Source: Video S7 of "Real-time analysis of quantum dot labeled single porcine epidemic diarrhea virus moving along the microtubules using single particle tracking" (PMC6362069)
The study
The authors label PEDV, an enveloped coronavirus, with quantum dots by copper-free click chemistry and follow single viruses in live Vero cells, measuring trajectory, velocity and mean square displacement in relation to the microtubules.

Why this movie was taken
It is one of the single-virus examples recorded for tracking. Vero cells were transiently transfected with an EGFP-microtubule plasmid (green), and 24 h later were given quantum dot-labelled PEDV (red; strain CV777, an attenuated vaccine virus) for 30 min at 4 °C to let it attach, then imaged at 37 °C in 5% CO2. Yellow or orange is where red and green overlap. It is a single small cropped panel, 35 frames, 4 s apart; the printed clock runs from 0 to 136 s. A white circle, added by the authors, surrounds a red spot, apparently the tracked virus. No scale bar is visible in the frames supplied, and the place of the crop within the cell is not stated.

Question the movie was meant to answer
How does a single labelled virus change position over time relative to the microtubules?

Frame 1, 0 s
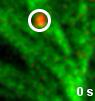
A Vero cell is meeting a single porcine epidemic diarrhea virus, an enveloped coronavirus whose spikes bind the cell surface. The cell's microtubules, marked by EGFP, are polarised tracks. In other work, many viruses enter by endocytosis, and dynein then hauls the virus-carrying vesicle toward microtubule minus ends, usually near the nucleus, while kinesins pull it outward. The virus has no motor of its own, so any long directed run would come from the host's transport machinery. Attachment at 4 °C lets particles bind while largely blocking uptake, so warming to 37 °C releases a roughly synchronised batch. The movie asks whether this particle stays put, wanders or travels along the microtubules.

At 0 s the quantum dot signal forms one compact spot, consistent with a single virus or a small cluster. It lies in a gap between two microtubule segments that roughly line up, so one track may pass beneath it, and its lower edge overlaps EGFP signal. Farther along, several microtubules converge into a dense bundle. Overlap at this resolution shows proximity, not attachment, and one frame cannot say whether the virus is still on the membrane or already in an endosome, nor which way the microtubules point.

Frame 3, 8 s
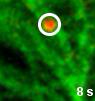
The virus is now moving relative to the cell: over both 4 s steps it advances the same way, toward the microtubule segment that runs down into the dense bundle, covering about its own spot's width. The bundle stays roughly where it was, so drift of the whole cell is an unlikely explanation. At 8 s one EGFP-marked segment leads up to the virus and another leaves its far side, which strengthens the earlier guess that a track passes beneath it.

The path cuts obliquely across that line, however, so this is not yet a clean run along it. A motor, probably on a virus-carrying endosome, could be pulling the particle, or a slightly shifting microtubule could be carrying it sideways. Virus still bound to receptors could also drift in the membrane, and two steps in one direction can arise by chance. If the spot is near the diffraction limit, this is slow for a motor, which often moves around 1 µm/s.

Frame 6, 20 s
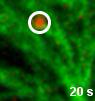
The virus stops advancing, then reverses and loses nearly all it had gained, so its early movement was not the start of a sustained run. From 8 to 16 s it only jitters, by up to about a third of its spot's width per step. In the single step to 20 s it jumps back by about one spot width, away from the bundle-bound microtubule, and ends close to where it was at 0 s. The nearby microtubules shift much less, so neither cell drift nor a sliding track readily explains the whole jump.

The jump runs largely across that microtubule, which now shows beside the virus instead of leading into it. This weakens the earlier idea that the virus is riding this track. It may be moving on a receptor-bound patch of membrane, or in a vesicle that let go or was pulled onto a crossing filament. Opposing dynein and kinesin could also cause reversals, though mostly along one track. A single 4 s step cannot separate these. The quantum dot signal also dims at 20 s, which could be blinking or a change in depth.

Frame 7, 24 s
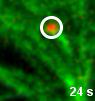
The virus reverses again, going back toward the bundle-bound microtubule by nearly one and a half spot widths in this single 4 s step, which more than makes up the ground lost in the jump at 20 s. It now lies at the near end of that EGFP-marked segment, with the overlap concentrated on the side facing it. The segment shifts only slightly and the bundle stays in place, so the virus is again moving relative to the cytoskeleton.

Its departure was therefore brief. A virus-carrying vesicle that loosely holds, releases and recaptures a track would behave this way, but so would virus diffusing within a small patch of membrane above it. The step still cuts obliquely to the microtubule, so motor-driven travel along it is not shown; a run down the segment toward the bundle would support that. The quantum dot spot is sharper and brighter at its peak than at 20 s, but its total light has not recovered, so it has probably come nearer to focus while still emitting less than before.

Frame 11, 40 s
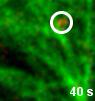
The virus leaves the bundle-bound microtubule it had reached at 24 s, so that meeting did not become a run toward the bundle. By 28 s it has stepped back about one spot width, roughly in line with the segment but away from the bundle. It barely moves until 32 s, then makes two similar-sized steps sideways toward a neighbouring, steeply running microtubule. At 40 s the EGFP-marked segment bends past the virus, which lies clear of its brightest part. The segment shifts and changes shape, but the bundle stays put, so whole-cell drift is unlikely.

This weakens the idea of recapture at 24 s. A step along the segment followed by travel across it suits receptor-bound virus diffusing in the membrane, or a vesicle held only loosely by motors. Probably less likely, a vesicle is switching to the neighbouring track, which it has not reached. The quantum dot signal is dimmer by 36 s and remains weak, so a change in depth or blinking makes fine position less certain.

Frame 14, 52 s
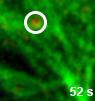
The virus abandons its approach to the neighbouring, steeply running microtubule and makes its most sustained move so far, so my guess that it was switching to that track now looks wrong. It takes three successive steps in nearly the same direction, away from that track. The first two are each about two-thirds of a spot width and retrace the positions it held at 36 and 32 s; the third is roughly twice as long. At 44 s the virus overlaps the near end of the bundle-bound segment, and by 52 s it is clear of it on the far side. The bundle barely moves, so the cell is not carrying it there.

This weakens confinement to a small membrane patch, while the retraced path hints at a preferred axis. A motor could be pulling a virus-carrying vesicle along a filament unresolved in the diffuse EGFP signal, or along actin, which is unlabelled. Free diffusion could still produce three aligned steps. The virus passes the resolved microtubule without following it. Its quantum dot signal stays weak, yet no other speck nearby is half as bright, so the link across the longest step is reasonable though not certain.

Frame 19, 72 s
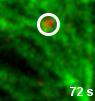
The virus does not keep moving away. It shuttles back and forth, and the run that looked sustained at 52 s is undone. It steps about two-thirds of a spot width toward the bundle-bound microtubule by 56 s, retreats farther by 60 s and barely moves until 64 s. By 68 s it jumps back more than two spot widths, then shifts only slightly, ending close to that microtubule's near end. The bundle moves far less, so the cell is not carrying it.

These moves stay within a strip much longer than it is wide, lying obliquely to the resolved microtubule. Bursts and reversals along one axis would suit a vesicle pulled by opposing motors on an unresolved filament, but diffusion within an elongated membrane zone remains possible. The return also revives confinement, over a larger area than I first supposed. The quantum dot signal is faintest at 60 s and brightens by 68 s. No second spot of similar brightness appears in the field, so this is probably the same particle, though a swap across the long jump cannot be excluded.

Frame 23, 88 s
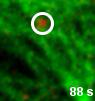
The virus keeps shuttling: one fast move outward, then a slower return that stalls partway. By 76 s it has jumped nearly two spot widths away from the bundle and the steeply running microtubule. By 84 s it has come back in two steps of roughly three-quarters of a spot width each, then barely shifts by 88 s, ending about two-thirds of a spot width from where it was at 72 s. The bundle stays in place, so the cell is not carrying it.

Out and back follow nearly the same line, which strengthens the case for movement along one axis. A faint EGFP band runs roughly in that direction beside the virus at 72 and 84 s, so opposing motors could be pulling a vesicle along it; diffusion in an elongated membrane zone still fits. At 88 s an EGFP-marked strand runs from near the virus toward the bundle, yet the virus has not followed it. Net transport remains small.

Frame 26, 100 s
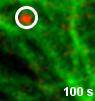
The virus swings outward again, away from the bundle, in three successive steps that lengthen each time: roughly a third of a spot width by 92 s, nearly half by 96 s and about a full width by 100 s. The bundle stays put, so the virus is moving relative to the cell. It passes its 76 s turning point by about half a spot width or a little more and stops close to the one it reached at 60–64 s, so it fits continued shuttling within the same zone better than escape.

The aligned, lengthening steps resemble the 40–52 s excursion and suit a motor pulling a vesicle, with the opposing motor probably winning on the returns. Three steps are still too few to exclude diffusion in an elongated zone. An EGFP-marked band stands out beside the virus at 100 s, running broadly the same way but at an angle to its path, so travel along it is not shown. The quantum dot signal strengthens to 100 s, through less blinking or a shift toward focus.

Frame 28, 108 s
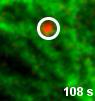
The virus turns back again, as continued shuttling predicts, and this return is slow at first, then fast. It moves back toward the bundle by about half a spot width by 104 s, then by about two in nearly the same direction by 108 s. It is heading for a steeply running microtubule that became distinct at 100 s, lying nearer than the one it approached at 40 s, but it is still well short. The bundle stays put, so the cell is not carrying the virus.

The return roughly follows the axis of the outward moves, which suits a vesicle pulled back and forth by opposing motors. Its fast phase is now toward the bundle, whereas the 76–84 s return was slower than the outward jump, so speed gives no clue to which motor acts. The bright EGFP band runs roughly the same way but fades into diffuse signal near the virus's path, leaving a continuous track unproven, and diffusion in an elongated zone remains possible. The quantum dot dims at 104 s and recovers by 108 s, making identity across the longer step slightly less certain.

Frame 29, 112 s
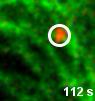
The virus keeps moving toward the bundle instead of stalling partway as it did at 88 s. It advances nearly one and a half spot widths in this 4 s step, again toward the steeply running microtubule, and now lies beside that track with a narrow gap between them. The bundle stays in place, so the virus is moving through the cell.

Two large steps in a row in the same direction modestly favour a motor pulling a virus-carrying vesicle, but diffusion back across an elongated zone still fits. The virus is approaching the EGFP-marked microtubule from the side, so it is not yet travelling along it. Capture would need a turn and a run parallel to it, and a similar approach to another steep strand at 40 s ended in retreat.

The quantum dot signal now looks stretched, about one and a half times as long as wide, and overlaps more EGFP. The long axis is steep but tilted from the microtubule and lies mostly across the virus's own path. A second unresolved particle, a focus change or a sideways shift during the exposure could each explain this, so the shape does not show attachment.

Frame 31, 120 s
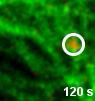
The virus first backs away from the steeply running microtubule, then jumps right up to it, reaching a track it had only approached before. By 116 s it has retreated about two-thirds of a spot width; by 120 s it has moved nearly two and a half spot widths the other way, onto the line that microtubule occupied at 112–116 s. The bundle stays in place, so the cell is not carrying it there.

A vesicle pulled by a motor along an unresolved filament could cross the gap this way, but so could diffusion. The jump cuts obliquely across the microtubule, so any capture would still need a following run along it. EGFP overlaps the virus, especially on its bundle-facing side, yet the microtubule itself no longer stands out at 120 s. It may have moved or left focus, so contact is unproven.

The quantum dot signal is compact at 116 s, so the earlier stretching was temporary. It is dimmer and irregular at 120 s, making identity across the jump less secure, although no rival spot is visible.

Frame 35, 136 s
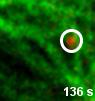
The virus settles where its last jump took it, and the movie ends in a pause rather than a run. It shifts less than half a spot width away from the bundle by 124 s, partly returns by 128 s, then only jitters to 136 s. The quantum dot signal is compact again, making position and identity more secure than at 120 s.

The pause fits a vesicle tethered to a microtubule or held by opposing motors, but also virus trapped in a membrane patch or by actin. By 132 s EGFP-marked strands reappear on both sides of the virus, one leading toward the bundle, so a track may pass beneath it. EGFP overlap falls by 136 s, leaving stable attachment unproven.

Overall, the virus alternates fast jumps with pauses and reversals, without a sustained run along any resolved microtubule. Motor-driven shuttling remains plausible, but 4 s sampling cannot exclude diffusion.

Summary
PEDV has no motor, so long directed travel in a Vero cell would depend on host transport, probably dynein or kinesin pulling a virus-carrying endosome. Before uptake, receptor-bound virus can also diffuse in the membrane. This movie does not show which stage the virus had reached.

From 0 to 24 s the virus advanced, fell back almost to its start at 20 s, then reached the near end of a microtubule segment leading to a dense bundle, but did not follow it. From 40 to 108 s it shuttled obliquely to that segment: outward to 64 s with one brief return, back by 68 s, outward by 76 s, partly back by 84 s, outward to 100 s and back toward the bundle by 108 s. It continued that way at 112 s, briefly retreated, then jumped at 120 s to the line of a steeply running microtubule, and paused there until 136 s. For the first 104 s it stayed in a zone under four spot widths long, and at 104 s it was about one spot width from its start. It finished roughly four spot widths from its start, all of that net gain coming between 104 and 120 s. The microtubule network slid by only about half a spot width overall, so whole-cell drift does not explain this.

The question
The movie answers this partly. The virus changes position through jumps, reversals and pauses, mostly along one axis, often crossing or approaching EGFP-marked microtubules without a sustained run along one. The authors' caption calls this movement along microtubules with a return. The returns are clear; the track is not. In their Video S2, by contrast, a virus runs one way along a visible EGFP strand.

The movie does not establish attachment, motor use or whether the virus is inside the cell. The 4 s interval, dim quantum dot signal at several times and diffuse EGFP leave diffusion possible. Without a scale bar, I cannot give a speed.

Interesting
First, the virus is at nearly the same place at 24, 72 and 108 s, and its outward turns at 60–64 and 100 s also nearly coincide. For the first 104 s its mean square displacement levels off after about 8–12 s, as confinement would predict, though one short track is weak evidence. An unresolved track or an elongated membrane zone could guide it. In other work, PEDV moved bidirectionally along one or several microtubules with dynein and kinesin-1 (PMC7872075), and showed slow, restricted motion at the membrane before fast directed motion inside (PMC8092227). I am moderately sure of the return, as no rival spot is visible, but unsure of the cause. Faster imaging, then nocodazole or latrunculin, would test dependence on microtubules or actin.

Second, the virus stays nearly still from 128 to 136 s after its jump. It could be tethered, held by opposing motors or trapped at the membrane. The pause is clear but brief. Longer tracking, a cell-impermeant quencher and an early-endosome marker could distinguish surface from endosomal virus.

Third, the bundle-bound segment is distinct at 0 and 24 s, but faint at 72 s and no longer clear at 108 s, while another steep strand becomes distinct at 100 s. They may have grown, depolymerised, moved or changed focus. Bleaching alone is unlikely because overall EGFP signal falls only slightly. My confidence in remodelling is low; fast z-stacks, with and without low-dose taxol, would test it.

